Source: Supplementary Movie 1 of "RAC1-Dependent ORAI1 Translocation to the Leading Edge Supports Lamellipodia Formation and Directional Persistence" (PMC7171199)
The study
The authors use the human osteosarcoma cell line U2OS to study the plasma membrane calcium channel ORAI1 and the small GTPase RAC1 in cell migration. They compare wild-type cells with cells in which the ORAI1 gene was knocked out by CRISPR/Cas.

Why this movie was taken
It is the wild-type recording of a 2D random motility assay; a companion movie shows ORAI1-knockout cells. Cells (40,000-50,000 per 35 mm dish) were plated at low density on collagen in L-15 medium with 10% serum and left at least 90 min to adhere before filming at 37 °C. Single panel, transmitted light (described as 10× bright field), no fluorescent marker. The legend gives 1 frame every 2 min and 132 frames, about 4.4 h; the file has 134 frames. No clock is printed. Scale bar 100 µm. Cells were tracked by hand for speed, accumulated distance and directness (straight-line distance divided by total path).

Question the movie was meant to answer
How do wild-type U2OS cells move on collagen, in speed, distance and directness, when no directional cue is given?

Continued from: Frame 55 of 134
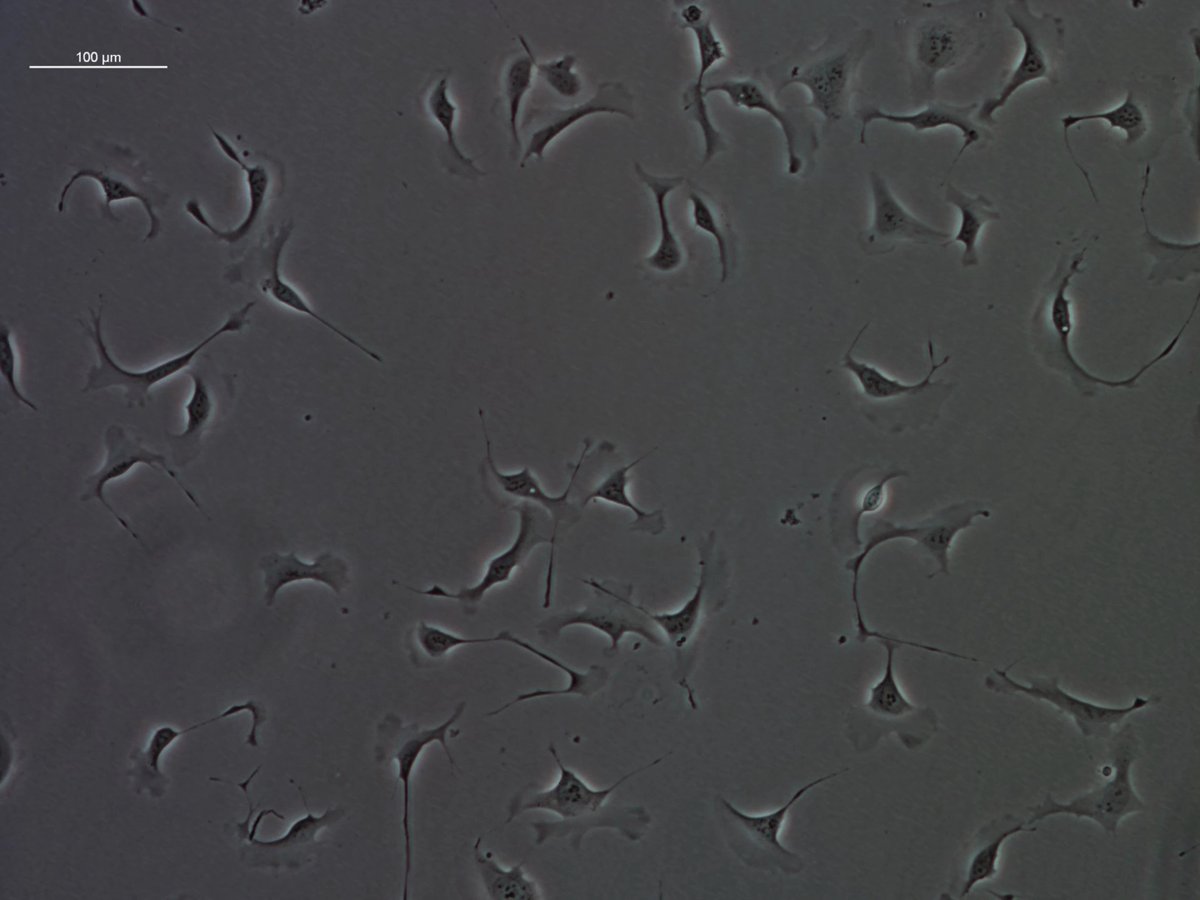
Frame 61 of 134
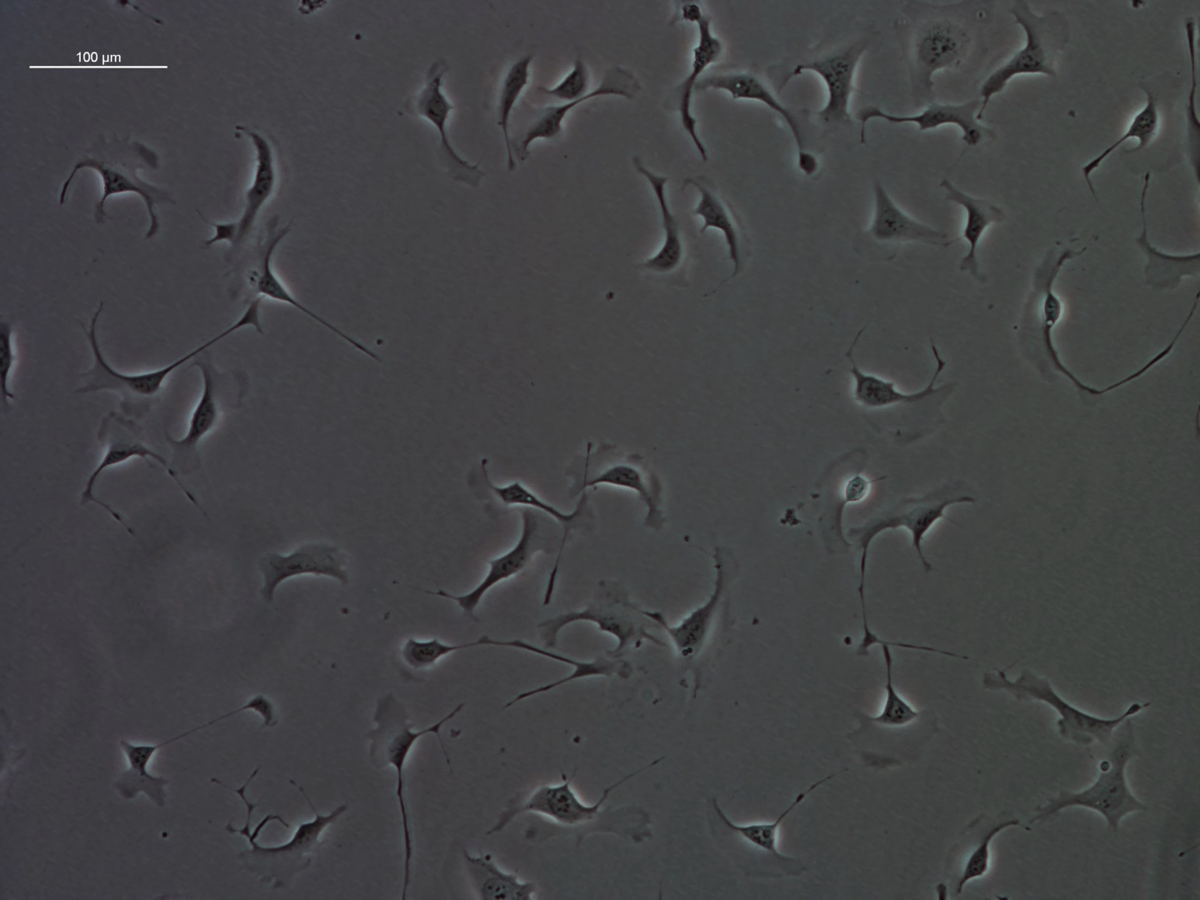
Front and rear fall out of step again. The refractile cell of the overlapping pair is still elongated after about 8 min, then rounds up over the last 4 min or so as its tapered ends withdraw. Its thin fan persists, so its elongation did not last but its front did. A second recoil fits, but entry into mitosis becomes possible again.

In the far upper-right cell, the bend of a kinked tail slides about 40 µm over 12 min toward the tail's fixed far tip. The tail stays kinked while its outer segment shortens from roughly 65 to 25 µm, so the adhesion at the bend probably gives way bit by bit under tension. The bottom-left cell carries its body about 15 µm away from an anchored tail end, drawing the link into a thread; this probably reflects adhesion that outlasts the advance.

Other cells become more polar. Near the centre, a triangular cell loses a thin process and becomes a crescent with one broad fan, while a spread cell near the top gains a concave side. The central spindle shortens an upper arm but gains less than 10 µm, its lower process still holding.

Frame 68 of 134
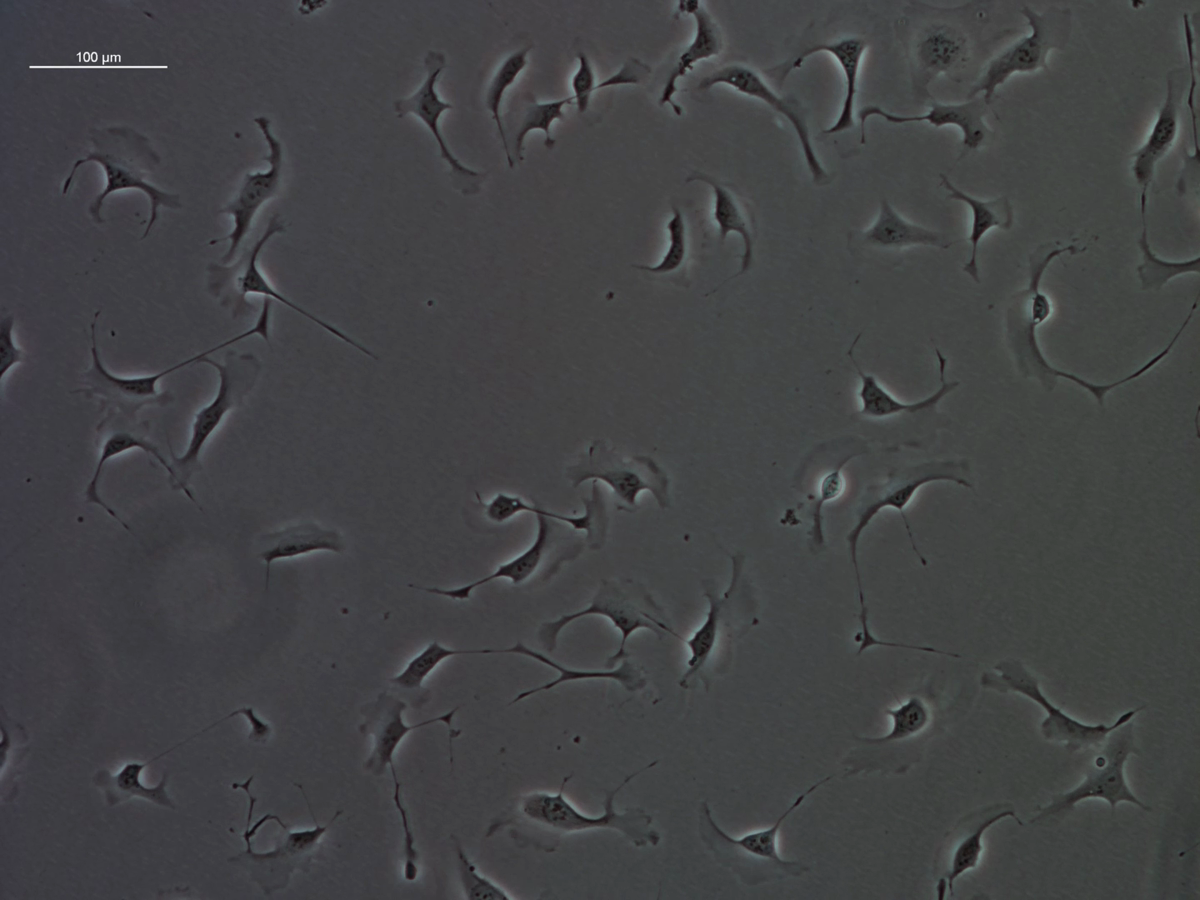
Rear release is now clearing long processes, at different speeds. The central spindle finally withdraws its lower process, shortening it in steps by roughly 60 µm over about 12 min. Its body becomes compact and shifts only about 10 µm, while the branch point of its processes opens a lamella of its own, so losing a held process does not by itself give the cell one dominant front.

Near the top centre, a crescent keeps a tail of about 65 µm, then recoils it by about 35 µm into a thick stub within 2 min, as expected when a tensed adhesion fails. At lower right, a fan-bearing cell detaches from a neighbour's long tail within about 4 min and rounds its rear into a concave margin, while the neighbour's tail stays put. Contact may have promoted this, but tension suffices.

The refractile cell of the overlapping pair lengthens again and moves about 15–20 µm within its persistent fan, making mitosis less likely. The bottom-left cell keeps advancing, its thread to the anchored tail end thinner still but not visibly broken.

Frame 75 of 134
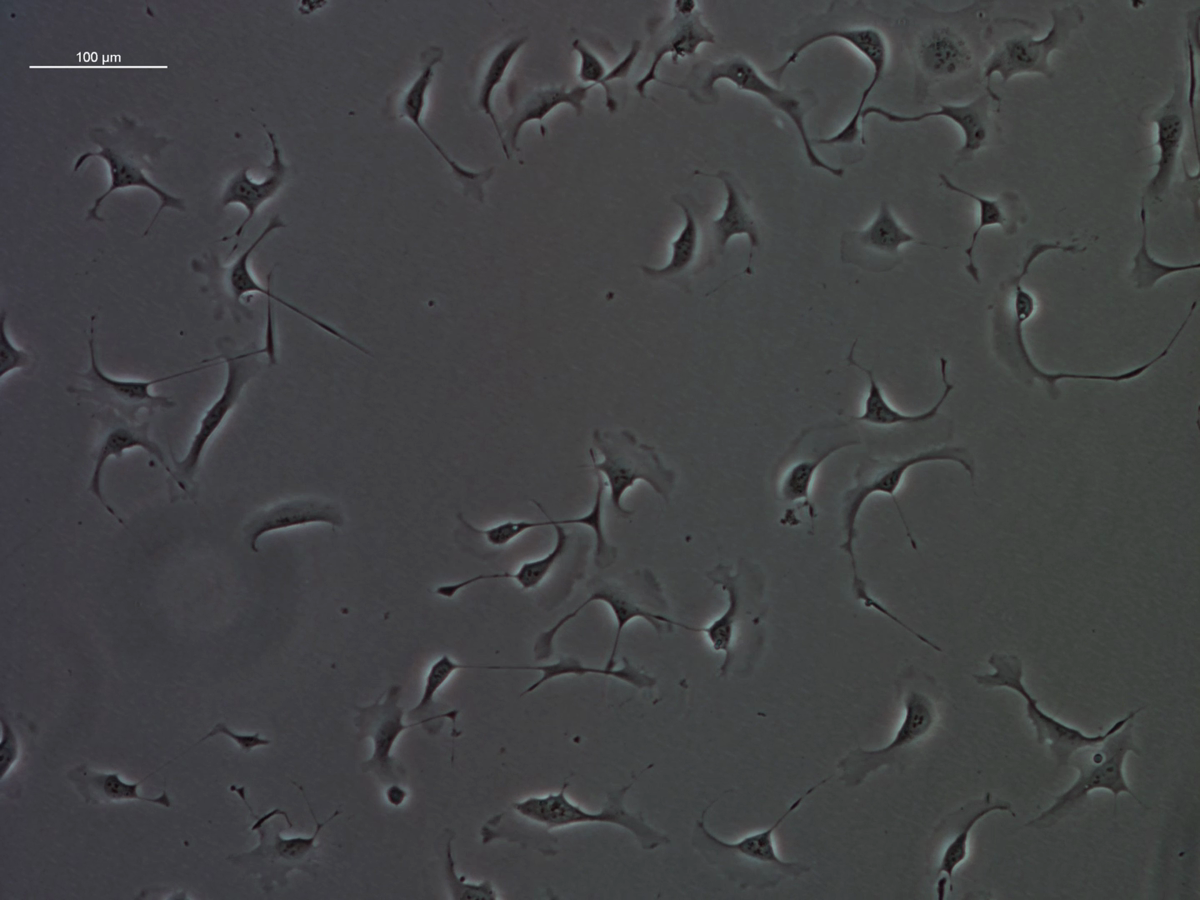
Stored tension in trailing processes is handled in three different ways. At bottom left, the thread between the advancing cell and its anchored tail end gets thinner but does not break. The body, now a spindle with a short side tail, moves another 15 µm or so, while the tail end stays behind and begins to draw out toward it. Its adhesion therefore probably carries the thread's pull. The partner in the overlapping pair instead loses the anchor at a bend in its long tail within about 4–6 min. The tail straightens while its far end holds or slips only slightly, again showing that it is under tension. A third cell, at lower left of centre, reels in a bulb-tipped tail by roughly 55 µm over 14 min, steadily rather than by snapping, and its body barely moves.

The refractile cell of the overlapping pair pulls in its lower tail, flattens and shifts roughly 20 µm into its persistent fan. It remains one cell, so its rounding was almost certainly recoil, not mitosis. Its polarity axis outlasted two collapses, which should favour directness.

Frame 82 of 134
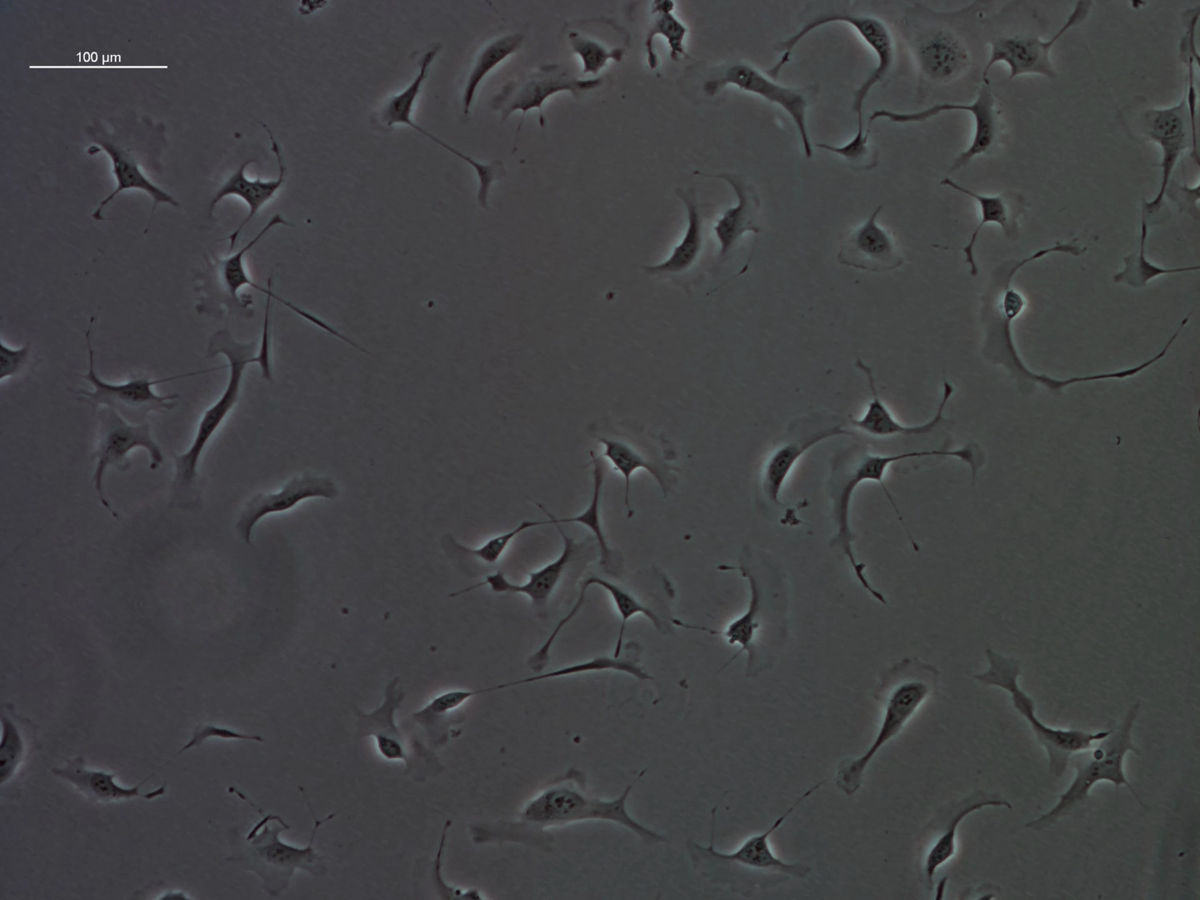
Tension in the rear processes is still reshaping cells, but release now changes direction as well as length. The overlapping pair's partner reels in its straightened tail by roughly 50 µm over 14 min, about 20 µm of it in the last 2 min, as if the final adhesions gave way together. Its once-refractile neighbour keeps moving into its persistent fan, by another 15 µm or so.

Other cells rotate their axis. A small fan-shaped cell at upper right drops its side tail, becomes roughly discoid and draws a new tail from a different side. At lower right, a broad lamella narrows into a tail while the opposite end spreads, probably a front-rear switch. Such turns would lower directness.

At lower left of centre, the reeled-in bulb reaches its cell. The nucleus stays visible in the spread body until the bulb merges with it, so the bulb was the retracted tail; within the next 2 min the whole body contracts into a refractile mass. The bottom-left tail end lengthens toward its parent along the thread that still joins them.

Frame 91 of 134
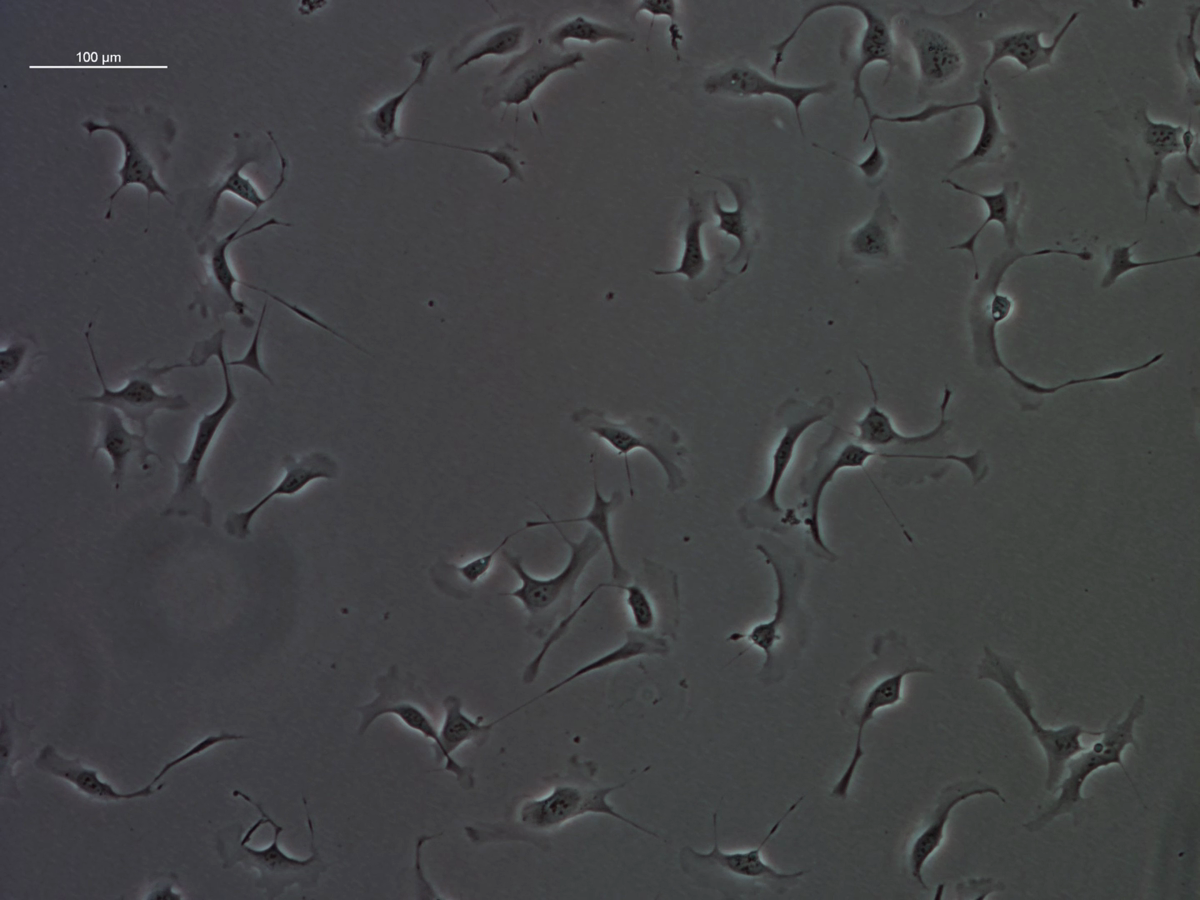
Loss of a single dominant front changes how some crescents travel. Two of them, one at left and one right of centre, straighten into spindles with a lamella at each end. This roughly reverses the sideways bulging that seemed to make crescents. The left body still moves about 18 µm in 18 min, toward its upper end, whereas the right one gains less than 10 µm, so a second lamella does not always stall a cell. The right-hand one first gives up the arm touching its neighbour, so release or contact may have redistributed protrusion.

Elsewhere, rear release comes with a persistent fan. A crescent below it draws in a side tail over the interval and carries its body roughly 15–20 µm toward its fan. Just to its left, a cell loses a short tail within about 10 min and becomes compact, with its fan open but another long process still held. The adjacent crescent at right reels in about 45 µm of tail within about 6 min, mostly by contraction.

At bottom left, the tail end thickens and stretches along its thread, and by the end of the interval it and the cell's own tail form one continuous process. Cytoplasm has probably flowed back into a link that was never lost.

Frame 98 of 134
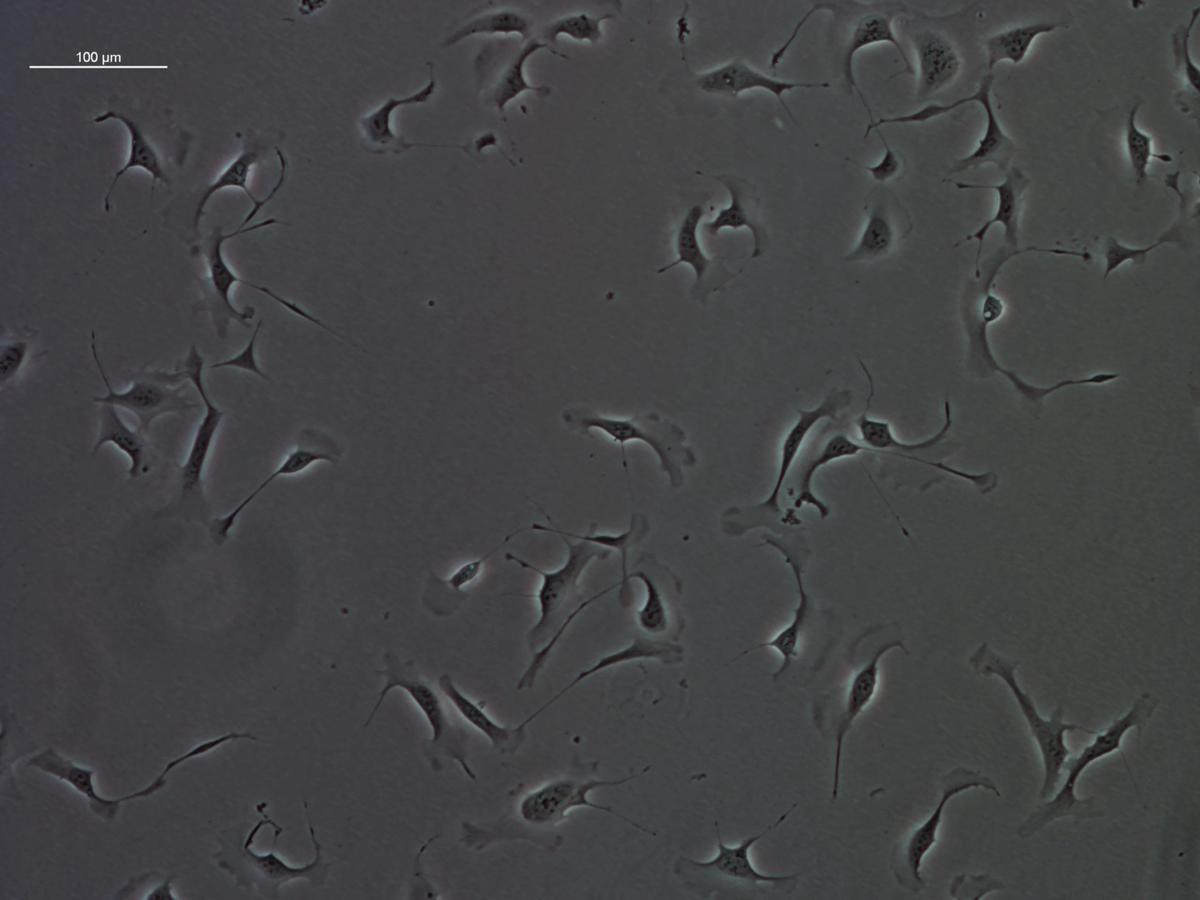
The two double-ended spindles now take different courses, which shows that stalling depends on whether one end gains control. The left one draws its body roughly 15 µm toward its upper fan and thins the opposite end into a tail. That end still creeps outward slightly, so the contest is only partly settled. The right one spreads both ends further apart while its body stays nearly in place: protrusion continues, but the opposed pulls probably cancel.

Rear release continues around them. The crescent beside the right spindle pulls in its lower arm by about 30 µm, mostly within about 4 min. At far right, the long curved cell withdraws its lower tail by a similar amount, mainly in the last 4 min, yet its body moves only about 6 µm, no faster than before.

At lower left of centre, a touching pair separates within about 4 min as one cell narrows into a spindle alongside its neighbour. Contact inhibition or simple adhesion failure could explain this. Near the centre, the triangular far end of the former central spindle, joined to its body by a beaded thread and with no nucleus that I can see, loses its upper process. It turns its long axis by almost 90° and opens a small lamella at a new end, so a process end can probably repolarise without the cell body.

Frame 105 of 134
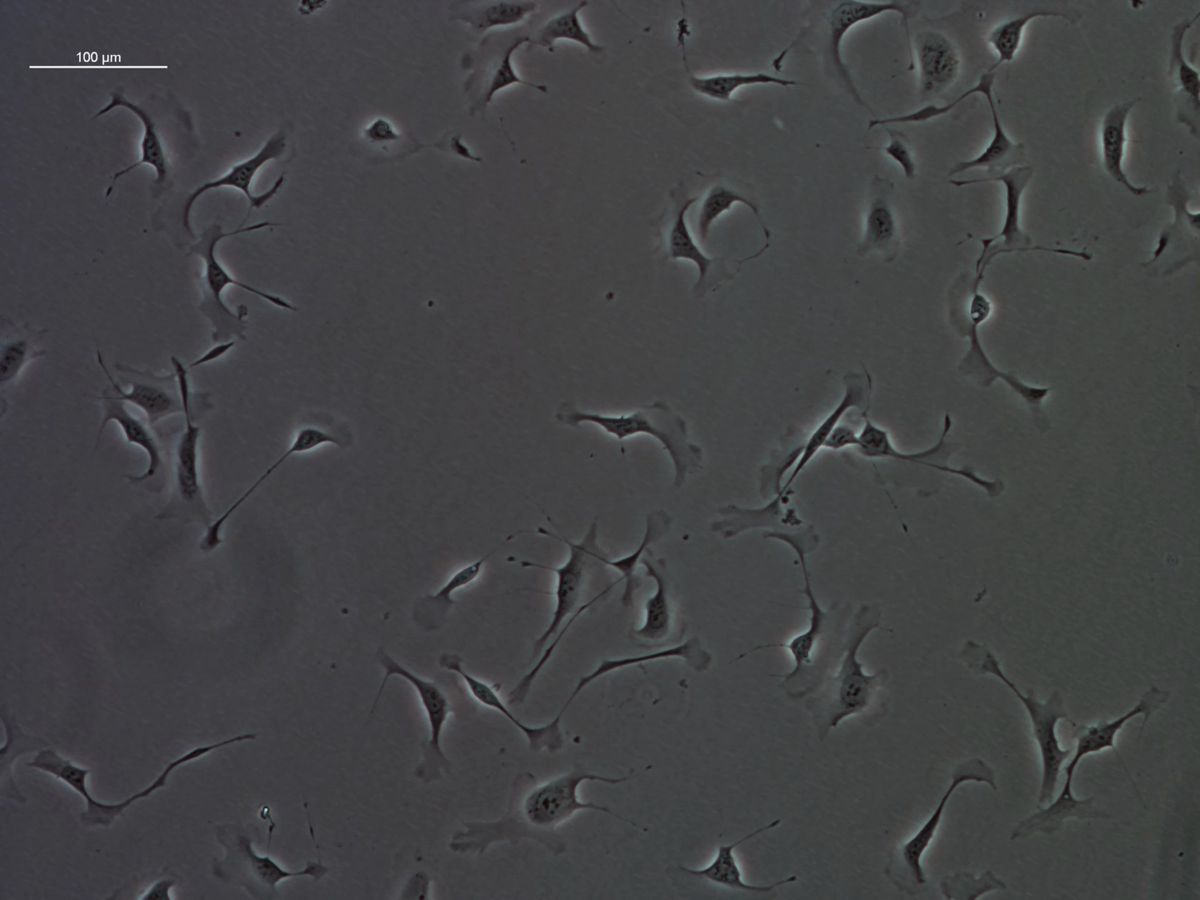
Losing a tail has opposite consequences in different cells, so release alone does not set what happens next. The cell at lower right of centre holds a tail of roughly 50 µm, then loses most of it within about 4–6 min. Rather than balling up, its body flattens and its lamella widens to both sides, probably because tension falls while strong adhesions keep it spread; its front is now less defined. At upper left of centre, a crescent draws in its upper arm steadily over about 10 min and becomes compact and refractile, still linked by a thread to the small piece beside it.

The curved cell at far right reels in another 50 µm or so of lower tail, mostly in the last 6 min, but its body keeps its slow pace of under 10 µm per interval, so retraction gives it no spurt.

The two double-ended spindles both gain ground. The right one breaks its deadlock and moves its body about 20 µm toward its upper end, partly retracing its path; the left one gains 15–20 µm as its link thins, so its upper fan is still winning. The pair that separated at lower left of centre moves apart: one cell stretches its leading end roughly 30 µm away and opens a lamella there. This fits contact repulsion, but that end now meets another cell's tail.

